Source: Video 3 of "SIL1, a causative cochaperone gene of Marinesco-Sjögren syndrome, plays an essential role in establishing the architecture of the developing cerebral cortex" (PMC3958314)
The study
The authors introduce plasmids into progenitor cells of the ventricular zone of mouse embryos (ICR strain) at embryonic day 14 by in utero electroporation, to test what the co-chaperone SIL1 and its partner HSPA5 do in newborn cortical neurons.

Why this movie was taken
It appears to be a control slice, carrying EGFP plus the empty pSUPER vector, for comparison with slices in which SIL1 is knocked down. Green is EGFP filling the electroporated cells and their progeny; unlabelled tissue is dark. Coronal slices 200 µm thick were cut at E16 and cultured under a confocal microscope. By the general methods, frames are 15 min apart for about 24 h, each a merge of focal planes about 50 µm deep. Single panel, no clock or scale bar. White arrowheads mark three cells; the frames do not say why.

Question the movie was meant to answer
How do the position and shape of labelled neurons behave over time in a control slice?

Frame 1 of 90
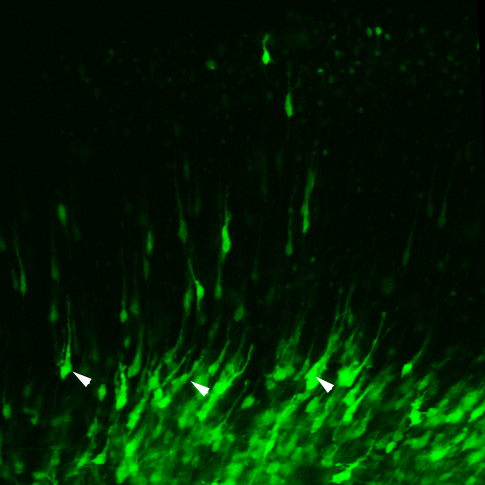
Neurons born from the electroporated ventricular-zone progenitors are leaving the deep cortex for the cortical plate, and this slice catches them two days after labelling. In embryonic cortex, such neurons typically pass through a multipolar stage in the subventricular and intermediate zones. They then become bipolar and climb radial glial fibres: a leading process extends toward the pia, the centrosome and nucleus are pulled forward in steps, and the rear contracts. Unlabelled neurons and most glia are present but dark.

EGFP-filled cells crowd the deep tissue, probably the intermediate zone. Many are elongated along a slanted common axis, while a few are branched and may still be multipolar. At the upper edge of this crowd, including near the arrowheads, cells point leading processes toward the pia. Farther out, sparse spindle-shaped neurons with thin leading and sometimes trailing processes are probably already in the cortical plate, and two bright cells lie near its outer part. Migration has therefore begun but is unsynchronised; a still frame cannot show who is moving.

SIL1 releases ADP from HSPA5, the ER chaperone, letting it cycle through client proteins. With only empty vector here, the slice should give the normal pace and shape changes against which SIL1 knockdown is judged.

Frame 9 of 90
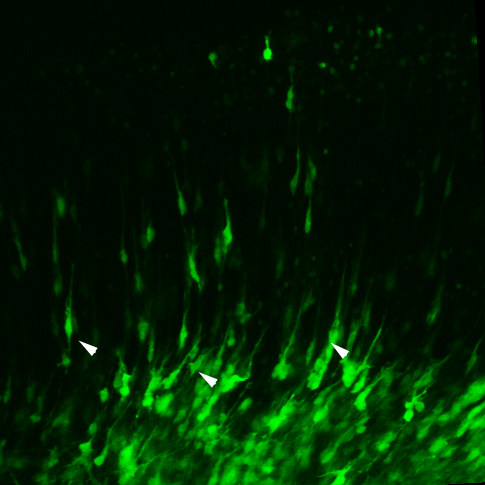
The bipolar neurons are climbing toward the pia, each at its own pace. The arrowheads move with their cells, so they mark tracked neurons. Over roughly two hours, the left one carries its soma about two soma lengths outward. Its leading tip advances less, so the nucleus probably is being drawn into a process already laid down. The bright body it leaves behind could be a trailing swelling or a separate cell. The right one also advances and pulls clear of a labelled neighbour that stays put. The middle one barely moves and stays irregular with short processes, possibly not yet fully bipolar.

Several spindle-shaped neurons farther out climb as well, while others hardly shift. Near the middle cell, another neuron's leading process bends into a hook without its soma advancing, perhaps as it explores or loses its guide.

The two outermost bright neurons move little; they may be pausing or finishing migration.

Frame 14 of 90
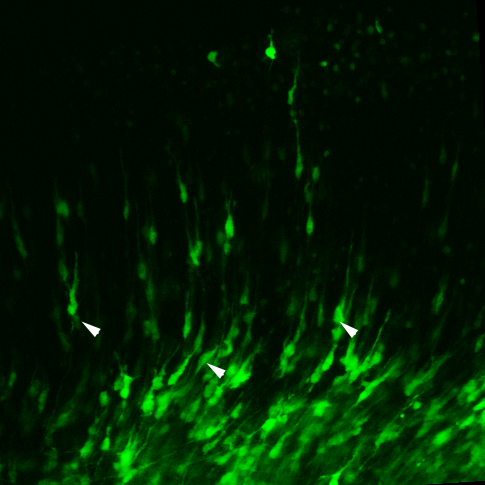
The bipolar neurons keep climbing, but their leading tip and soma do not advance in lockstep. Over about 75 minutes, the right tracked neuron extends its leading process farther than its soma moves. The left one gains little for about 45 minutes, then moves its soma most of a length in the last half hour and ends rounded behind a thickened process base. In other migrating neurons, such a dilation holds the centrosome and precedes nuclear movement (PMC5532600), though neither is labelled here. The bright body behind it fades from view, which fits a retracted trailing swelling better than a stationary cell.

The middle neuron inches outward and becomes more elongated, perhaps turning bipolar. Its hooked neighbour loses the hook late in the interval, consistent with withdrawal of a misdirected process.

The fastest climber is an unmarked slender neuron between the left and middle cells, moving two to three soma lengths in about 45 minutes before pausing. Farther out, one neuron's process reaches toward another directly above, probably along a shared radial path. In the deep crowd, a cluster of rounded bodies breaks into fragments, possibly a dying cell.

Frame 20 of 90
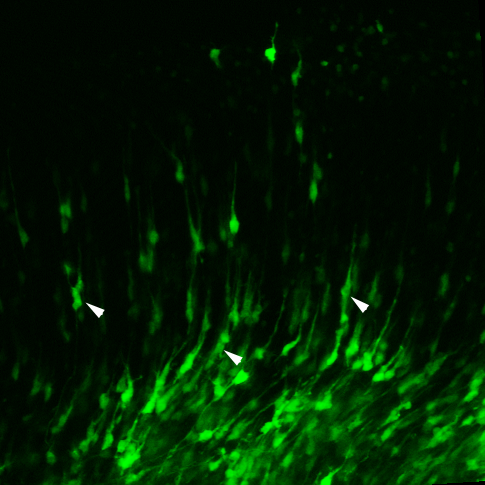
Process growth and soma movement are now clearly separate steps. In the cortical plate, one neuron holds its soma almost still while replacing short, tufted leading branches with a single long process toward the pia. Nearby, the lowest cell of the radial file stays put for about 45 minutes, then jumps within one frame interval, as expected of saltatory nuclear movement; the neuron ahead advances more evenly.

The middle tracked neuron now climbs about a soma length and points outward, supporting a turn toward bipolar migration. Between it and the right one, a compact, irregular cell curls into a C, then straightens with a pia-directed process, perhaps a similar transition. The right tracked neuron slims as it advances, with labelled cells close behind, probably sharing its route.

The left one advances only modestly, despite its earlier swelling. Its front looks forked, through real branching or overlap with a neighbour. The two outermost bright neurons part ways: the brightest stays put, while the one below it draws its soma about a soma length outward toward a tip that hardly moves. The shortening process resembles terminal translocation, the glia-independent last step known from other work (PMC5410752), though no glia are visible here.

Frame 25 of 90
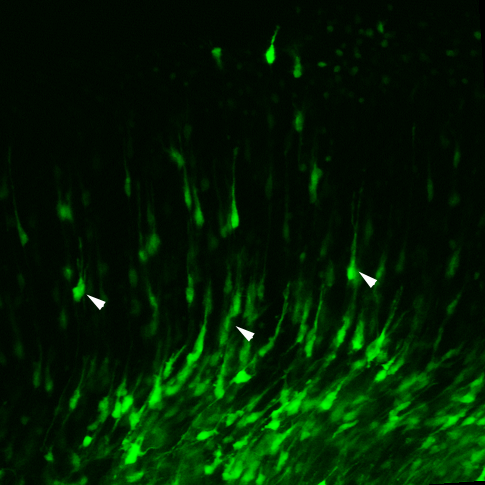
The right tracked neuron completes a translocation step. Over the first 45 minutes its stretched body gathers into a compact, teardrop-shaped soma ahead of its former rear, as expected if the nucleus is pulled forward while actomyosin contracts behind it. The soma then advances less, but the leading process keeps lengthening and ends in what look like two fine branches: either probes for the next hold, or the processes of two overlapping neurons. Its follower climbs too, but the gap between them widens.

The left neuron gains little ground. Its soma compacts beneath thin processes while a small body stays beside it, so the earlier fork was probably partly overlap with a neighbour. The middle neuron advances as a slender spindle but dims, perhaps by leaving the imaged depth.

Farther out, an apparently V-shaped cell resolves into two neurons climbing side by side, probably on adjacent radial paths. A nearby neuron instead swaps its long, tilted process for a short tuft as its soma advances. The brightest outer soma still holds its place, and the one below it gains only a fraction of a length as it becomes compact, consistent with the end of its translocation.

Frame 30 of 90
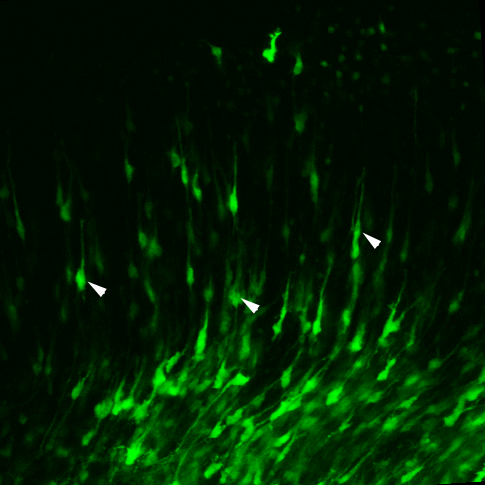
The tracked neurons are at different points of the migration cycle. The right one begins another step: its compact soma stretches into a slender, two-lobed body at the base of the leading process, while the tip advances less. The front lobe could be a pre-nuclear swelling, but two fine processes run side by side above the lobes, so two overlapping neurons are at least as likely. A dimmer cell follows closely. The left neuron replaces several short processes with one long one as its soma gains less than a length, probably preparing for its next step. The middle neuron draws level with a slower neighbour until their outlines merge into one faint, irregular body, so whether it lost its spindle shape cannot be judged.

In the cortical plate, a bright neuron's soma approaches a nearly fixed leading tip, shortening its process. The brightest outer neuron stays in place, but its outward process thickens and grows an irregular, branched end, consistent with early apical-dendrite differentiation, though stress could also distort it.

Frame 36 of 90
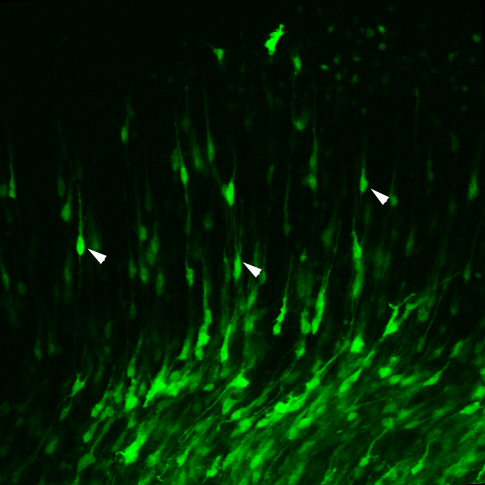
The left tracked neuron makes the step it seemed to be preparing. Its soma barely moves for about 30 minutes, then accelerates more than a soma length outward as a smooth spindle. The tip advances about as far, so process growth keeps pace with the nucleus. The right one climbs more evenly, and its soma gains on its tip, shortening the leading process. Its former rear lobe stays behind with the follower, so the two-lobed body was two overlapping neurons, not one soma with a pre-nuclear swelling. The middle neuron emerges from its overlap as a slender spindle with a labelled neighbour close behind, strengthening the case for bipolar migration.

At the deep crowd's edge, one neuron pulls free behind a long process. Its neighbour instead thickens its process while its rear holds still, perhaps loading the next step. To the right, a neuron splays its forked front with little soma advance, probably still choosing a path.

The brightest outer neuron shifts its body most of a soma length into its thickened process as its rear shortens, becoming stubbier and ragged. Translocation could produce this, but so could stress.

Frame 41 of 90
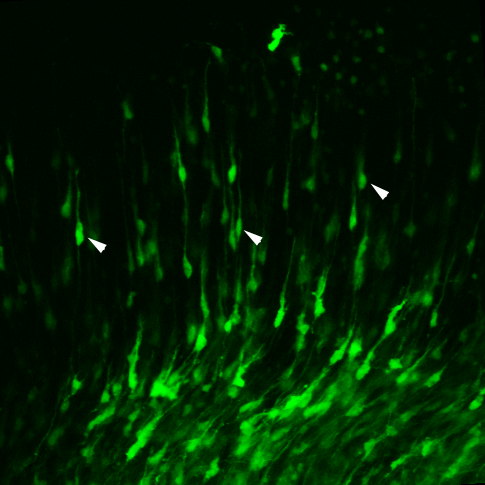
The tracked neurons change places in the stop-and-go cycle. The middle one is now the fastest of the three, climbing almost two soma lengths in about 75 minutes. Late in the interval its spindle separates into two neurons, so a labelled companion had been climbing in overlap with it; both are slender, which still supports bipolar migration. The left one slows to a modest gain after its step. The right one nearly stalls, while a dim unmarked neuron beside it climbs past. Its pause is therefore local to that cell, not a slice-wide loss of motility. Behind it, the elongated follower separates into two neurons, and the front one climbs away and narrows the gap.

At the deep crowd's edge, one neuron slides obliquely up its long process until its soma sits beside a rounded, nearly stationary cell. Its tip advances less, so the process shortens and thickens, as expected when nuclear movement outpaces tip growth. The forked neuron nearby resolves into one stout process without soma advance, supporting branch selection before movement.

The brightest outer neuron remains ragged and gains little.

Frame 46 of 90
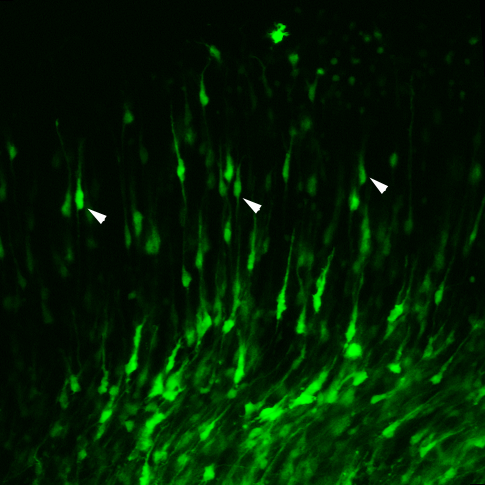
The left tracked neuron enters another step. Its soma gains little for about 30 minutes, then climbs more than a soma length and passes a neighbour that holds its soma still behind a long process with a small swollen tip. The middle one instead climbs steadily, leaving its labelled companion behind. The right one stays nearly stalled while its follower moves up, compacts and stops just behind it.

Near the outer cortical plate, a neuron shortens its process by moving its soma toward a nearly fixed, bent tip. This again resembles terminal translocation.

At the deep crowd's edge, a neuron emerges from a bright cluster as a single spindle. Nearby, an apparent thickened leading process resolves into a second neuron climbing away, so the earlier "loading" reading may partly have been overlap.

The brightest outer cell draws up its rear and contracts into a compact, spiky body, favouring stress or degeneration over dendrite growth.

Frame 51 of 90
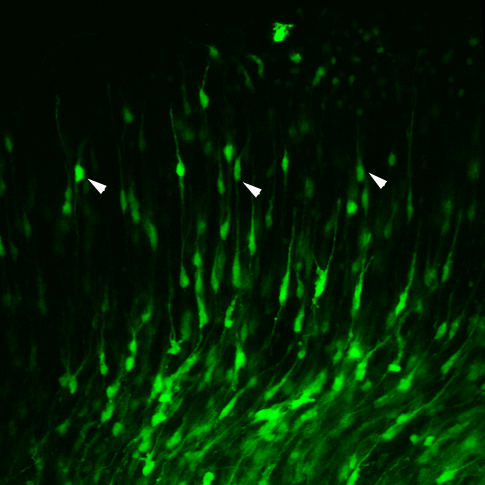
Tip growth and soma movement trade places within neighbouring neurons. The left tracked neuron draws its soma more than a soma length toward an almost fixed tip over about an hour, then stops and rounds up. The long-process neuron beside it does the reverse, extending its tip while its soma holds. The middle neuron keeps climbing, more slowly, and the right one and its compact follower stay stalled.

At the deep crowd's edge, one neuron leaves its rounded neighbour and climbs over a soma length. Another branches at its front, then sends one branch far pia-ward with little soma advance, probably securing a route first. A third collapses its thick process into short branches within one frame interval and then hardly advances, so a bipolar shape can be lost abruptly.

Near the outer plate, a dim neuron's soma moves into its curved leading process, again resembling terminal translocation. The brightest outer cell re-expands into a frayed body; such active remodelling weakens simple degeneration, though stress remains possible.

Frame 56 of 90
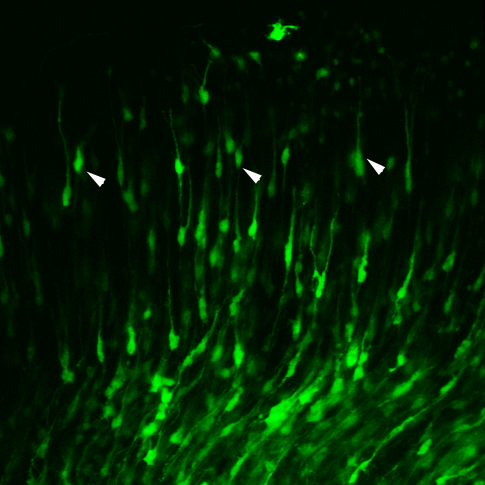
The neurons confirm that a forked front need not settle quickly on one path. The branched neuron at the edge of the deep crowd grows its shorter arm into a second long process while its soma stays put, so the earlier reading that it had secured a single route was premature. Nearby, another neuron barely moves its soma for about 30 minutes, then accelerates toward a tip that advances less, the expected nuclear catch-up. The neuron that had collapsed into short branches smooths its ragged soma and sends a long process pia-ward before moving, so its loss of bipolar shape was reversible.

The left tracked neuron re-elongates and makes a modest advance; the middle one slows further. The right one moves slightly after its stall while its bright follower climbs into its position, so its apparent thickening is probably overlap.

In the outer plate, the curved neuron shortens into a compact, angular cell early, then stays, consistent with completed terminal translocation. The brightest outer cell extends new arms sideways. That activity argues against simple degeneration, and it could even be a phagocyte carrying EGFP debris, though nothing here identifies it.

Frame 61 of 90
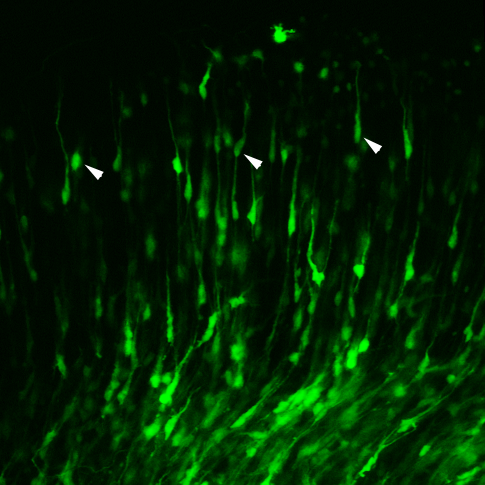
The branched neuron at the edge of the deep crowd is starting to favour one of its two leading processes. Its inner arm thickens while the other thins, and its soma rounds up without advancing, as if cytoplasm is being committed to one branch before the nucleus moves; the thin arm persists, so the choice may not be final. Nearby, an obliquely climbing neuron gains about a soma length and swings its leading process toward the pia, probably joining a radial path.

The right tracked neuron ends its stall: its soma outruns its tip and it leaves its follower behind, confirming that they overlapped. To its right, an unmarked neuron moves its soma more than a length toward an almost fixed tip. The left tracked neuron halts and rounds up, while the middle one gains little behind a long, slightly bent process.

In the outer plate, one neuron's soma elongates into its shortening process, possibly beginning terminal translocation. The brightest outer cell draws its arms in again but does not migrate.

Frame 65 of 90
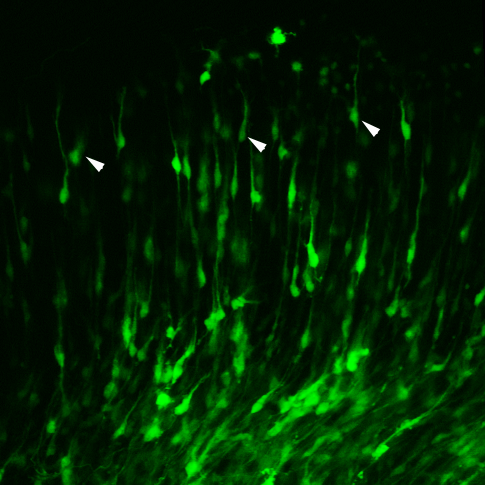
The branched neuron at the edge of the deep crowd resolves its choice: it loads the inner arm, then its soma jumps about a soma length into it within roughly one frame interval and becomes a smooth teardrop. The thin outer arm fades, so branch selection preceded nuclear movement here. Small branched filaments appear at its old rear; they could be remnants of that arm or the leading tip of a follower, so whether the arm was retracted or shed is unclear.

Not every shape change leads forward. The slender neuron to its left, which had rebuilt a long process after its earlier collapse, loses it again and becomes a rounded cell with short processes, without advancing. It may be resetting its polarity repeatedly, or be under stress. The oblique climber also stalls and becomes squat; the fine pia-ward processes above it may be its own or a neighbour's.

The right tracked neuron advances about a soma length while its leading process also lengthens. The middle one speeds up again, so its slowdown was only a pause. The left one barely moves and dims. In the outer plate, the elongated soma compacts near its upper end, supporting terminal translocation.

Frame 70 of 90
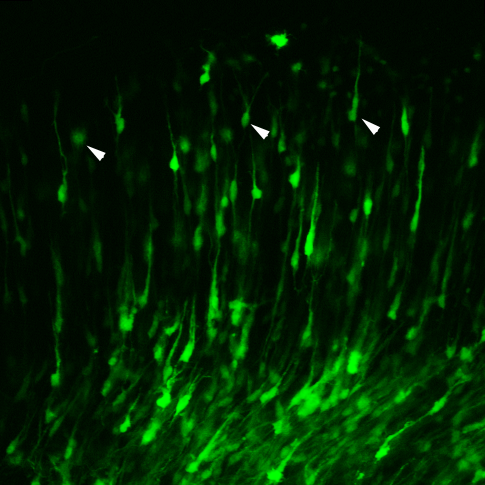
The neurons now separate two uses of the leading process: pulling the soma forward and branching near the end of the route. The middle tracked neuron advances about a soma length, and its single process becomes a clear V near the outer plate. Known terminal arborisation of leading processes makes early settling plausible, but renewed path-finding would look the same. The right tracked neuron nearly stops with its tip near the pial edge, while the left one drifts outward and blurs, probably leaving the imaged depth.

Deeper, an unmarked neuron to the right climbs slowly, then accelerates over the last 30 minutes and rounds up past its earlier tip. At the deep crowd's edge, an irregular soma beneath long processes flows into a thickened process base and becomes a spindle.

The formerly branched neuron slims behind a stout process. The fine branched filaments at its old rear stay there, joined to a process rising from below, so they are most likely the leading tip of a follower rather than pieces of the rejected arm.

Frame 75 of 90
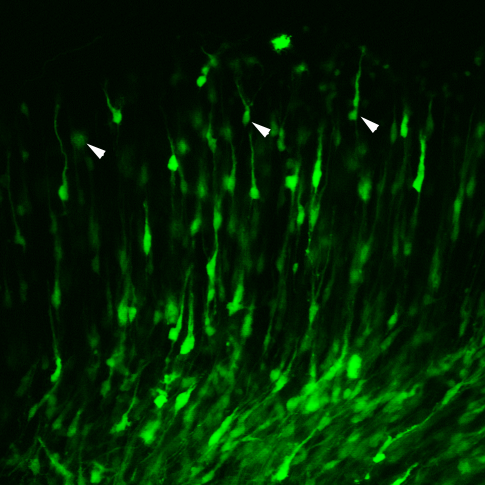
The formerly branched neuron now covers more ground than any neighbour: its soma climbs about three soma lengths while its tip gains less. Late in the interval its long column resolves into a bright front soma with a dimmer body and a thin beaded trail behind, either its own rear lagging or a close follower. Its choice of branch therefore did not slow later travel. The neuron just beside it also steps outward but leaves a small round body near its old position, probably a trailing-process swelling or a shed fragment. To the left, another neuron surges about two soma lengths in roughly 45 minutes, then nearly stops, again a saltatory pattern.

The tracked neurons are mostly stationary. The middle one holds its soma while one arm of its V thins and dims, so this looks more like branch selection than stable arborisation, though that arm may have left focus. The right one stays put with its tip still near the pial edge, possibly settling beneath the pia.

At the deep crowd's edge, a neuron climbs level with and slightly past its rounded neighbour. Below them, a cell's leading process breaks into irregular pieces without soma advance, suggesting stress or degeneration.

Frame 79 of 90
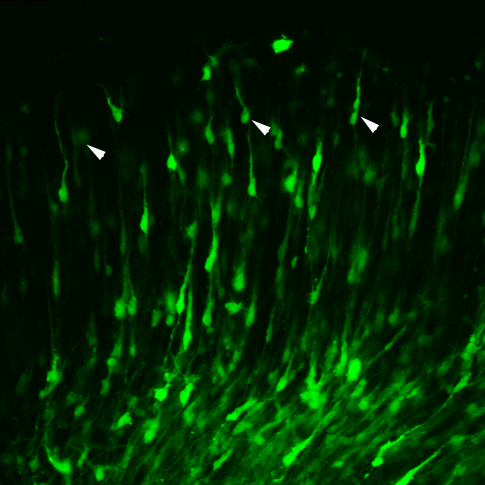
The neurons at the edge of the deep crowd again show the two phases of a step, out of phase with each other. In the adjacent pair, the left neuron holds for about 15 minutes, then moves its soma more than a length in 30 minutes and pauses, drawing out a thin, beaded trailing process. The right one keeps a teardrop soma until the last frame interval, then stretches into its leading process, probably as the nucleus enters it.

Nearby, a spindle pulls away within one frame interval from a small cell with short arms that stays put, so these were probably two overlapping neurons, the stationary one still multipolar. Below, the supposedly fragmented process persists beneath fine, crossing branches, weakening my degeneration reading.

The formerly branched neuron slows. The middle tracked neuron now shows only one arm of its V, favouring branch selection; the right one stays parked. In the outer plate, a two-lobed neuron compacts slightly pia-ward, consistent with terminal translocation.

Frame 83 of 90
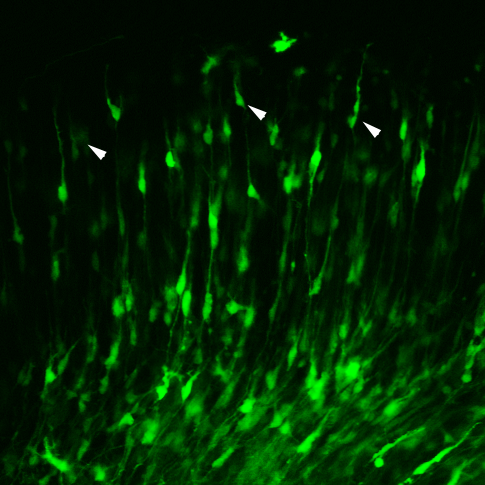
The middle tracked neuron turns its remaining process into a path for the soma. Over the hour the soma glides steadily about a soma length outward while the tip barely moves, so the process shortens, consistent with early terminal translocation beneath the pia. In the outer plate, the two-lobed neuron's bright soma moves into its branched front, mostly within one frame interval. The right tracked neuron stays parked, and the left one is too blurred to judge.

Tip growth without soma movement also continues: to the left, an outer neuron replaces a tilted process with a longer one aimed at the pia.

In the adjacent pair, the right neuron surges for about 30 minutes and then stops level with its partner, which makes most of its own gain later. The formerly branched neuron's soma stalls while the dimmer body behind it climbs and merges into its rear, as if a lagging part were drawn in, though a follower hidden by overlap would look the same. Farther left, the neuron that surged earlier climbs over a soma length.

At the deep crowd's edge, a slender neuron leaves its rounded neighbour. Within the crowd, another collapses from a spindle into a compact body with fine processes and little advance, probably a loss of bipolar shape.

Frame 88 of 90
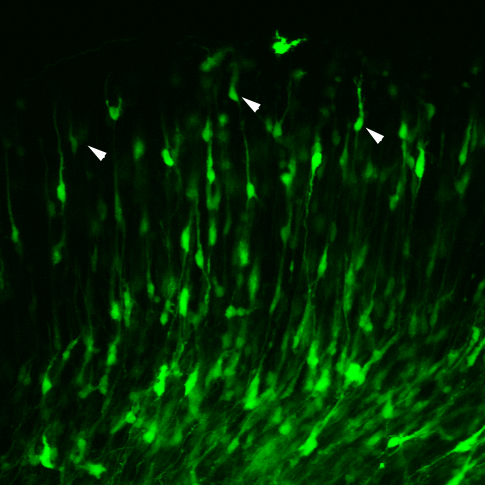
The deeper neurons still advance by steps, while neurons near the pia remodel their processes instead of travelling. In the adjacent pair, the left neuron pulls farther ahead of its stationary partner, climbing nearly two soma lengths and slowing late. Just to the right, a slower neuron stretches below a V-shaped pair of processes for about an hour, then its soma jumps into the left arm within one frame interval, leaving a beaded tail. The other arm may belong to the neuron above, so branch choice is unproven. Farther right, a neuron beneath a second V moves its soma into the right arm over about 45 minutes. The left arm there joins the trail of the formerly branched neuron, so this too is not clear branch choice.

The right tracked neuron's fine outer tip disappears within one interval, leaving a shorter, thicker process with a tufted end, while its soma rounds up without advancing. Retraction ahead of early arborisation is plausible, though loss of focus could hide the tip; this is not terminal translocation. The middle one gains only slightly. To the left, an outer neuron thickens a second arm while its single long process dims and bends, so its direction is still unsettled.

At the deep crowd's edge, an irregular cell elongates toward the pia, probably entering bipolar migration.

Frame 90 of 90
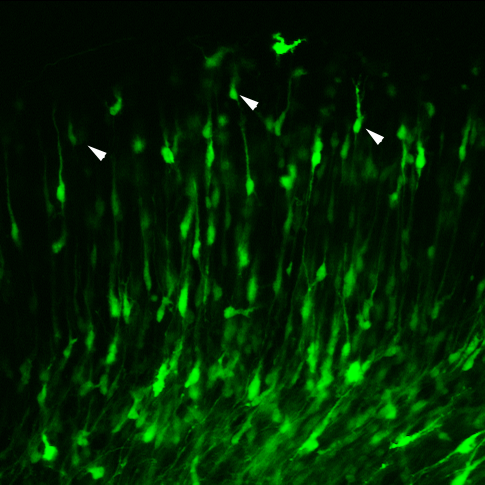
As the movie ends, neurons are still climbing out of the deep crowd while those near the pia continue remodelling. Beside the bright irregular cell at the crowd's edge, a neuron draws its small soma outward beneath a long, thin process already in place; the soma becomes distinct only in the last frame interval. At the second V, whose right arm a neuron has just climbed, a follower advances about a soma length and compacts at the fork. The neuron in the right arm rounds up without advancing and is still joined to the fork, so that arm now serves as its trailing process.

The two-armed outer neuron loses its inward-curving left arm while its soma shifts into the thickened right one, suggesting branch selection, though focus could contribute. The middle and right tracked neurons hardly move, consistent with near arrival.

In this presumed control slice, migration therefore remains active but asynchronous: processes extend, branch or retract, and somata follow intermittently.

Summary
Newborn cortical neurons leave the deep tissue and climb toward the pia in a cycle. A leading process extends and often branches, one route is loaded, and the soma follows in bursts. In other work, a dilation of the leading process holds the centrosome, and microtubule motors and actomyosin then move the nucleus (PMC5532600); none of these is labelled here.

At the start, EGFP-filled cells crowd the deep tissue and only about 5% of the labelled area lies outside the deep band; this rises to about 19% by 12.5 h (frame 51) and 25% by the end. By 7 h (frame 30), many bipolar neurons are climbing, out of step with one another. By about 12.5 h, the three tracked neurons have covered roughly 70–85% of their outward distance, which totals about ten to thirteen soma lengths. The middle one, irregular at first, was a clear spindle by about 10 h. The tracked neurons then slow one by one: the left from about 12 h, the right from about 16 h with its tip near the pial edge, and the middle from about 17 h. The middle one forks, then shortens its remaining process, while the right one parks and later loses its fine tip. At 22 h (frame 90), labelled neurons span the plate, while others are still leaving the deep crowd.

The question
The movie answers this partly. Labelled neurons spread from the deep crowd through the cortical plate (frames 1, 30, 51, 75, 90). The tracked cells travel many soma lengths with alternating surges and pauses (frames 25–51), then slow near the pia (51–90). Most climbers are bipolar, but shape is changeable: processes fork, retract and regrow, and somata alternately stretch and round up (51–65, 83–88). Several neurons in the outer plate end by drawing the soma toward a nearly fixed tip (14–25, 41–54, 79–83), as in terminal translocation (PMC5410752).

Absolute speed cannot be given without a scale bar. Overlap or focus loss obscures some cells: the right and middle tracked neurons each travelled for a time merged with a labelled neighbour, and the left one blurs after frame 70. Three chosen cells may not represent the slice. Its control identity is inferred, and no identified knockdown is available for comparison, so SIL1's role is untested.

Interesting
1. One neuron kept two leading processes for hours, thickened one, then its soma jumped into it (frames 51–65) and later travelled about three soma lengths in 75 minutes (70–75). Loading may commit the nucleus to a route. I am fairly sure of the order, less sure of the rejected arm's fate. Labelling centrosome and nucleus, or cutting one arm by laser, would test this.

2. Some slender neurons collapsed into short-branched cells without advancing (47, 65, 83). One of them collapsed, rebuilt a long process and moved about a soma length, then collapsed again (47–65), so the loss of bipolar shape can be reversible; whether it finally migrated is unclear. They may be resetting polarity, or be stressed by culture. Sparse multicolour labelling with a caspase reporter would separate these.

3. The brightest outer cell shifted its body about a soma length into its thickened outward process (28–46), then stayed there, ragged, compacting and regrowing arms until the end. It could be a neuron finishing translocation and remodelling its dendrite, a stressed neuron, or a phagocyte carrying EGFP. Its sustained activity argues against simple death, but its identity is uncertain. Staining the slice afterward for Iba1 and neuronal markers would decide.

